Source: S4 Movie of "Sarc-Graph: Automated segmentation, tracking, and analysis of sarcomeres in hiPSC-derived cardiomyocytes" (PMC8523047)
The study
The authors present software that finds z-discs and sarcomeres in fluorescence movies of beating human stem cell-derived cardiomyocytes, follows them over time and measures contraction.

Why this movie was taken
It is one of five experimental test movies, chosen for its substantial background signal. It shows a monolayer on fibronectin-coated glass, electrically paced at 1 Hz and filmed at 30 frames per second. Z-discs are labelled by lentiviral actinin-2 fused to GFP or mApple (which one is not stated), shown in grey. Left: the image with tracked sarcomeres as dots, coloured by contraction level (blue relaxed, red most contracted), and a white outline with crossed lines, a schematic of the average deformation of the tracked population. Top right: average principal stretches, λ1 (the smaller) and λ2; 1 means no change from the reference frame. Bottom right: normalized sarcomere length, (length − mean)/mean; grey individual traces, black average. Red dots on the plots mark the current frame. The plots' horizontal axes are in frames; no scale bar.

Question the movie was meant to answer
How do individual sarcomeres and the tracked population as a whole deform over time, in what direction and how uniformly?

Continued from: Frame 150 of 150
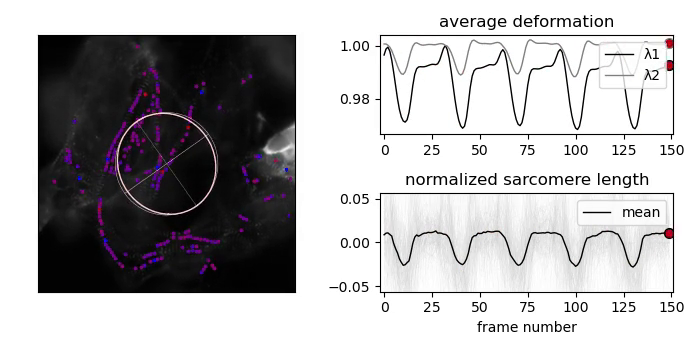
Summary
Human stem cell-derived cardiomyocytes contract as actin–myosin sliding draws together the z-discs marked by actinin-2. Probably each pacing pulse triggers this through a calcium rise, but neither was imaged. Five beats repeat at about 1 s intervals, peaking near frames 11, 42, 72, 101 and 132 (about 0.3, 1.4, 2.4, 3.3 and 4.4 s). In each, some sarcomeres first shorten and stretch others for about 0.1 s while mean length barely changes; the movie opens during such a stretch. The population then shortens together for roughly a quarter of a second, holds briefly, relaxes within about 0.2–0.3 s and rests for about a third of a second. Mean length swings from about 1% above average to 2.6–2.9% below, with no run-down.

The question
The movie answers this partly. The population's deformation is clear: both axes shrink, but unequally. At peak, λ1 is about 0.969 and λ2 0.989 (frames 11, 71, 131); relative to rest, this is about 2.4% and 1.2%. The main shortening axis is oblique and flattens by roughly 15–20° from early shortening to peak as the lower bundle joins (frames 36–42, 65–71). It turns back a few degrees in relaxation while the left bundle is still short. Individual sarcomeres are not uniform: some lengthen while others shorten (frames 32, 61, 122) and release is staggered (frames 16, 106, 136). How much they differ is less certain, because of the background haze and possible tracking error. Also, mean length falls almost 4%, more than either principal shortening, so the two measures are not interchangeable.

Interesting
1. Early sarcomeres stretch others at every onset, in the same places (frames 1–4, 32, 61, 92, 122), and the short upper interior run is then pulled out again itself. Earlier activation or greater strength could cause this. In other stem cell-derived cardiomyocytes on gels, a similar tug-of-war was largely random from beat to beat (PMC13574337); the repeat at fixed sites here points instead to lasting local differences. I am fairly confident of the pattern, not the cause. Simultaneous calcium and z-disc imaging, then cutting a junction or myofibril between the groups, would test it.

2. The left lower bundle is stretched first, shortens late and releases last (frames 61–80, 98–106, 127–141). This favours a delayed activation cycle over slow relaxation alone, with moderate confidence. Timing shift is not the whole story, because an outlying group beyond the side chain shortens early yet also releases late. Local calcium timing would separate these; moving the pacing electrode would test whether conduction contributes.

3. Sarcomeres at the side chain's bend lengthen in all five beats as the population shortens, and shorten back only as the lower side chain and left bundle release (frames 7–19, 36–49, 64–79, 97–110, 128–140). The site may be weak or overloaded, for example by an adhesion or cell junction. The recurrence is clear, but confidence in the cause is low to moderate, since local tracking bias could recur. Manual tracking, staining for adhesions and junctions, and softer substrates would test it.

